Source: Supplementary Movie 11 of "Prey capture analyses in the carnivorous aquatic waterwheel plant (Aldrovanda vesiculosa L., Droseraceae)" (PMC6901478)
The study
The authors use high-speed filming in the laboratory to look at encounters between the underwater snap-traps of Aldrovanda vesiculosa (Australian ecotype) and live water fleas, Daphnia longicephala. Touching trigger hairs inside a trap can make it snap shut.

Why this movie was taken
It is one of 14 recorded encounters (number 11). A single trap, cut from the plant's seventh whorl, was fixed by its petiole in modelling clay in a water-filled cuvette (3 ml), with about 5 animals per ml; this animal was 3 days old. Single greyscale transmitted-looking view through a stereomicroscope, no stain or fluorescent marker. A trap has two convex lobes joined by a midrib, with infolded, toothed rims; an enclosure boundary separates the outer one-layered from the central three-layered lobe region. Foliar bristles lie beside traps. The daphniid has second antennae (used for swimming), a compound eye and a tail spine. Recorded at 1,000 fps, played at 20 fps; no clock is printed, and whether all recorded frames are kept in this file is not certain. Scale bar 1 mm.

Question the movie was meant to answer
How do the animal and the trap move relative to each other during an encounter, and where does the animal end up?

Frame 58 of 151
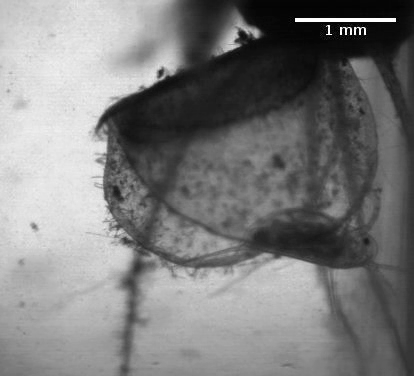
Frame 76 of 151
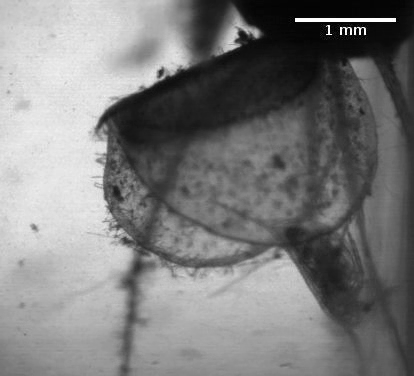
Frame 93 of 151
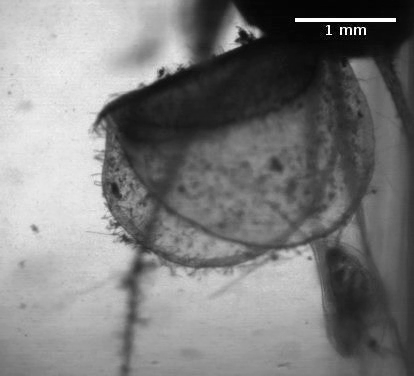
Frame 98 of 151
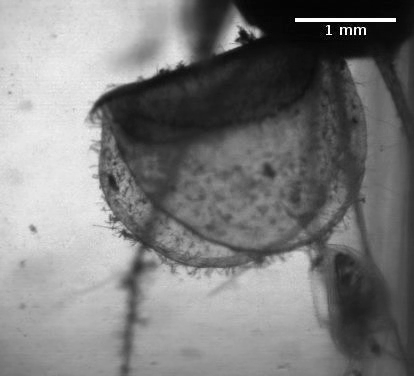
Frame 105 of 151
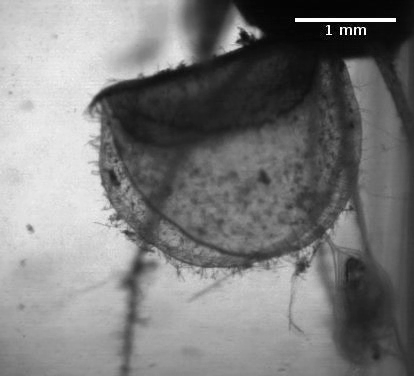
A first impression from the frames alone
The flea's exit turn swings its tail spine into the trap just before the trap moves. Up to about frame 58 the spine trails along or outside the rims. As the second stroke rotates the head outward (about frames 61-78), the spine pivots across the rim and points inward over the lobes, where it stays visible until about frame 95. The trap starts to move at about frame 90. The manoeuvre that frees the body therefore carries a long rigid probe toward the region where trigger hairs could lie. A spine that triggers the snap after the trunk has left would make the trap fire late and close empty. The sweep and its order are seen; passage between the lobes and hair contact are inference, since the spine could lie in front of or behind a lobe.

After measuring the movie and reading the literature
Escaping water flea's tail spine springs the trap
As a water flea turns head-first out of an underwater snap-trap, its tail spine swings in over the trap just before the trap shuts empty, and the original authors already named that spine as the trigger.

Whether the spine touched a trigger hair cannot be tested on this film: there is one view, no visible hair contact and no spine-clipped animal. What can be tested is the movement and its timing, in one event.

A water flea at the edge of an Aldrovanda trap turns and swims out, and the trap then closes empty. Up to about frame 58 its tail spine lies outside or along the rim. As the head turns outward, the spine swings from 15 degrees below horizontal to about 39 above it by frames 83-86. Read by eye, body and spine turn together within about 10 degrees, so the spine seems to be carried by the body. The tip is highest near frame 81 and is already sliding out when the trap starts to move at frames 89-90. Closure takes about 17 frames, close to the published 18 ms, so the trap moves about 8 ms after the highest tip position and 23 ms after the spine passes horizontal.

The spine is a plausible trigger, at about 0.55. Against it, the tip stays about 0.6-0.7 mm from the three-layered region in this view, where the paper says hairs are concentrated. After closure the spine ends at the rim and slips free, but it could have been behind a lobe. Water moved by the same stroke is a serious rival, since the authors invoke it for PCA 14. An antenna disturbed a filament inside the trap at least 65 ms before closure, and I found no published latency to judge that delay. A second, blurred animal had nearly settled beforehand.

None of four other movies repeats it. The spine points outward in PCA 3 before closure and in PCA 12 at frames 110-170; it was not identified in PCA 13, and the tail is partly covered in PCA 14. The paper also counts 1 of 14.

That paper already reports the finding. It states that PCA 11 was triggered by the tail spine, tabulates 'Tail spine wobbling' with the animal almost outside and facing out, and discusses long appendages as triggers and prey already leaving. Figures 3 and 5 show the position and the trigger mark; Figures 1, 2 and 4 and the supplement add nothing on this event. What is left is small: angles, lags, and rotation with the body instead of separate wobbling.

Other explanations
1. Water movement from the second stroke or the departing body (about 0.18). For: the paper assigns PCA 14 to water movement, and here the stroke overlaps the sweep. Against: nothing measured separates it from contact.

2. Earlier second-antenna contact with delayed closure (about 0.17). For: an antenna is inside the trap until about frame 23; a thin filament near (300,170) is displaced then and relaxes until about frame 90. Against: trap motion is 65 ms or more later; the filament may be an alga; I found no published Aldrovanda latency.

3. A second, out-of-focus animal (about 0.05). For: a blurred object moves in frames 1-60. Against: almost settled by frames 72-78.

4. Spine in front of or behind a lobe, closure due to something else such as the trunk (about 0.05). For: single view, spine not traced through closed lobes. Against: the sweep immediately precedes closure.

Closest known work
PMC6901478 (source, opened): same event, same spine trigger, same late closure; left over are the spine's angles, the lags and its turning with the body. PMC5431978 (passages read): Utricularia triggered by Ceriodaphnia antennae (7), head (6), carapace (1); different trap, no spine. PMC7671111 (passages read): Aldrovanda prey spectra, nothing on spine triggering in those passages. PMC4846995 (passages read): resting spikes in Aldrovanda traps, no trigger latency in those passages.

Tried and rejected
Splicing or dropped frames: not supported, closure length matches the published value. Automatic spine fits after f86: discarded. Trap-edge tracking in the other movies: PCA 12 and one PCA 3 patch drift with or are disturbed by the animal, so no spine-to-trigger lags are claimed there; motion energy likewise. My earlier statement that PCA 13 showed no inward sweep is narrowed to 'spine not identified'. Holding of the spine between the closed lobes is withdrawn as evidence, since behind a lobe looks the same. Reading the displaced filament as a trigger hair is unproven. Searches found nothing closer than the source.

